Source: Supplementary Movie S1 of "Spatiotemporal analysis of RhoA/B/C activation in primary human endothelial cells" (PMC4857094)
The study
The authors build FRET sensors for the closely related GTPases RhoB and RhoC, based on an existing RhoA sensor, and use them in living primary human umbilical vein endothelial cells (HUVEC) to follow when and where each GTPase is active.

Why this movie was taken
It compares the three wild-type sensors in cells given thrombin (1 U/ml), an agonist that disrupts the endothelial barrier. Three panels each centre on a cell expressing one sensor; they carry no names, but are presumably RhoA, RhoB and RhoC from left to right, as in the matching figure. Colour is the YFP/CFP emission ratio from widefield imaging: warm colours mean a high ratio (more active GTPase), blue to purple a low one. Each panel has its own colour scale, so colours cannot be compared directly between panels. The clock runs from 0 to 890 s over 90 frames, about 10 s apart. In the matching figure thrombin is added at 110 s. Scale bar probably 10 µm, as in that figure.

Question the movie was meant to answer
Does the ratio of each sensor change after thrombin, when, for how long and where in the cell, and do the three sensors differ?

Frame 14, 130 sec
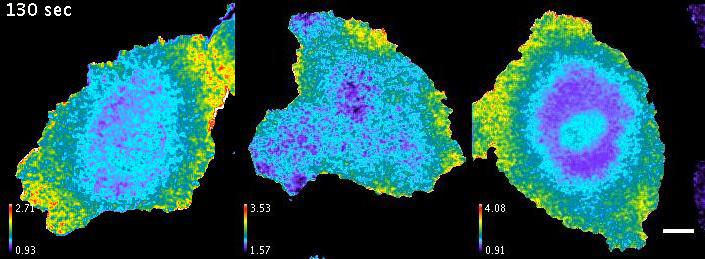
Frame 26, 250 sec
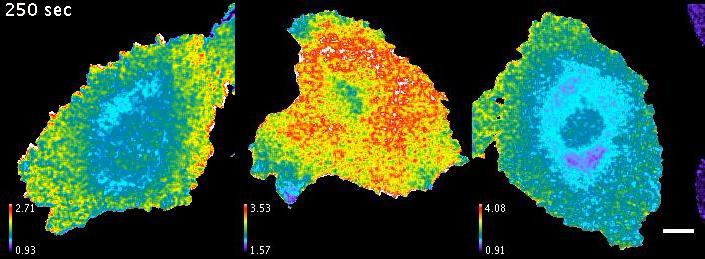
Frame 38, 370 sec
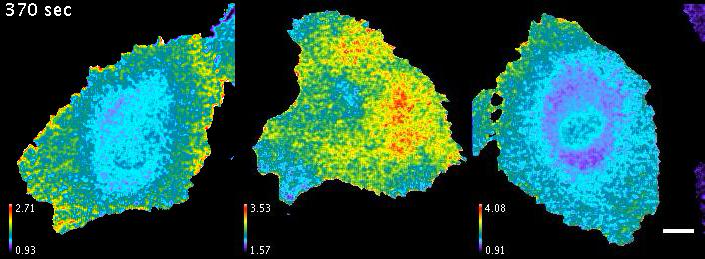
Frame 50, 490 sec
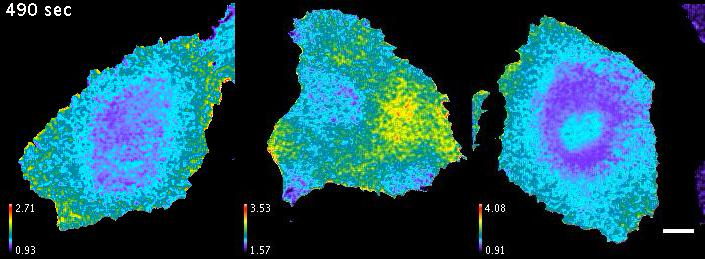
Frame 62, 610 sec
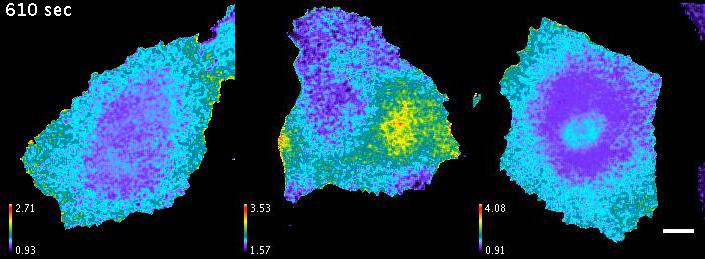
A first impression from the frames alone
One of the RhoB margins that activates most strongly is among the earliest and deepest to switch off. Seen: this margin saturates the scale at 150-170 s, is visibly low by about 270-300 s, and is close to the floor by about 610-660 s. The inner zone a short distance away stays high. Inference: a strong local pulse followed by deep local shut-off is what activity-dependent negative feedback would give, such as Rho-recruited GAP or local receptor internalisation. It is harder to explain by one cell-wide decay. Thin margins exaggerate ratio changes, and clipping hides the true peak.

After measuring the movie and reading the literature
Strongly activated RhoB edge fades early; neighbours do not
In one endlothelial cell given thrombin, a stretch of edge where the RhoB sensor lights up strongly fades sooner than equally bright edges beside it, and the size of the early response does not consistently predict the later fading, so the movie does not show that strong activity shuts itself off.

What is missing comes first: peak against decay over many cells, unclipped ratios, raw channels and an image of any regulator. There is one thrombin-treated RhoB cell, so mechanism is untested.

The reader noticed that one margin of this cell lights up strongly and fades early while an inner zone nearby stays bright. The pixels bear out most of this. The strip below the pointed corner reaches the top of the scale at 150-170 s, falls below 2.6 by about 300 s and is near 1.8 from 610 s; the inner zone holds about 3.1 until 370 s and ends near 2.4. Raw colour counts agree. The loss reaches 15-20 pixels inward from an edge that hardly moves, except at its right end. Of the 22 strongest edge blocks only 3 fade by 310 s, all in this strip.

Two parts of the wording fail. The strip is not the deepest: 11 of the 22 strong blocks are below 2.0 by 600-660 s, and the top and upper left end as low. Nor is it switched off: it was black before thrombin and is purple afterwards. Because the inner zone started higher, absolute colour exaggerates the contrast; borrowing the neighbouring corner's published baseline, strip and inner zone end at similar fold changes, which is inference.

The proposed cause, that a strong pulse drives its own deep shut-off, is not supported. The adjacent corner and right edge clip harder and persist. Across 152 blocks early activity has no relation to activity at 600-660 s (rho 0.00), and unclipped blocks alone give a weak positive one. The same test finds rho of about 0.9 in the RhoA and RhoC cells, even when their peaks are artificially capped.

Some measurements point the other way. In the right part of the cell alone, higher early activity goes with lower activity at 300 s (rho -0.44; edge blocks -0.50), though the edge relation is gone by 600 s. Strong edge blocks are low slightly more often than others, 11 of 22 against 24 of 64. Feedback therefore stays possible locally, at about 15%.

The paper shows this cell, plots a corner region and an inner region but not the strip, and says RhoB activity condenses into intracellular regions before declining. The fading margin is largely the complement of that statement. Fast Rho activation with delayed inhibition is established elsewhere. What remains is a real but small detail: in this cell decay is regional, and its cause cannot be read from the movie.

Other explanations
1. Activity-dependent local negative feedback (GAP recruitment, receptor internalisation), about 15%. For: strong pulse then early local fall; negative early relation in the right part of the cell; fast Rho rise with delayed inhibition is known elsewhere. Against: equally or more clipped neighbours persist; no negative relation over the whole cell, and none at the right-hand edge by 600 s. A local GAP not driven by the peak remains possible.

2. Display and baseline effect, likely (about 60%) to contribute to the apparent depth, not exclusive of the above. The strip began below the displayed floor, the inner zone near 1.7. Adjacent ROI 1 in Fig. 4d ends near 1.7-fold; my 2.27 there implies baseline near 1.3. If the strip shares it (inference), 1.8 is about 1.4-fold, close to ROI 2's 1.35-fold. Against: early timing differs from other low-baseline margins.

3. Edge thinning or background subtraction, about 10%. Against: fall extends 15-20 px in from a nearly still edge. Not excluded without raw channels.

4. Low RhoB in re-spreading edges, about 8% here. Upper-left and top edges advance while low, like the low-RhoB protrusion in Fig. 5b. Against: this edge is static or recedes; displacement against late ratio rho -0.37, shift-null fraction 0.13.

5. One cell-wide decay: rejected by regional time courses.

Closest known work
Nearest: PMC4857094 (source, opened): same cell; reports peripheral spike, regional heterogeneity and condensation of RhoB activity. Left as new: only the unequal decay of equally bright adjacent margins and the lack of a whole-cell peak-decay relation, in 1 cell.

Nearest for the mechanism: PMC7710677 (passages opened): recruiting an Lbc-type GEF in U2OS gives a quick Rho maximum then slower decay, explained by delayed negative feedback through myosin. Same pulse shape; different cell and stimulus, and there the perturbation and recruitment are measured.

Others:
- PMC9206115 (passages opened): RGA-3/4 GAP follows and ends Rho waves in frog and starfish; GAP imaged, different system.
- PMC7949024 (passages opened): Rac-driven Myo9b recruitment lowers Rho in protrusions; not driven by a Rho peak.
- PMC4592971 (passages opened): RhoA sensor, peripheral activation, gradients from separation of GEF and GAP.
- PMC6125323 (abstract opening only): RhoA FRET at endothelial junctions after thrombin; not RhoB decay.

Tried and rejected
- Peak predicts shut-off: not found over 152 blocks, 86 edge blocks or 24 rim sectors with shift null. It IS seen early in the right part of the cell and is kept as evidence against my reading.
- Clipping as the reason for the missing relation: capping early values in the RhoA and RhoC panels at their 80th, 60th or 50th percentile leaves rho 0.80-0.95, while RhoB stays between -0.10 and 0.24.
- Centre-to-edge gradient as the reason: after removing edge distance, RhoA and RhoC keep 0.78-0.91; RhoB 0.55, 0.15, 0.03.
- Rim-only artefact, duplicate frames, edge advance, palette inversion: not supported.
- S2 as replicate: different drug, moving cells.
- A drop near 560-600 s in several sectors at once coincides with the cyan-to-purple crossing, where inversion is nonlinear; not interpreted.

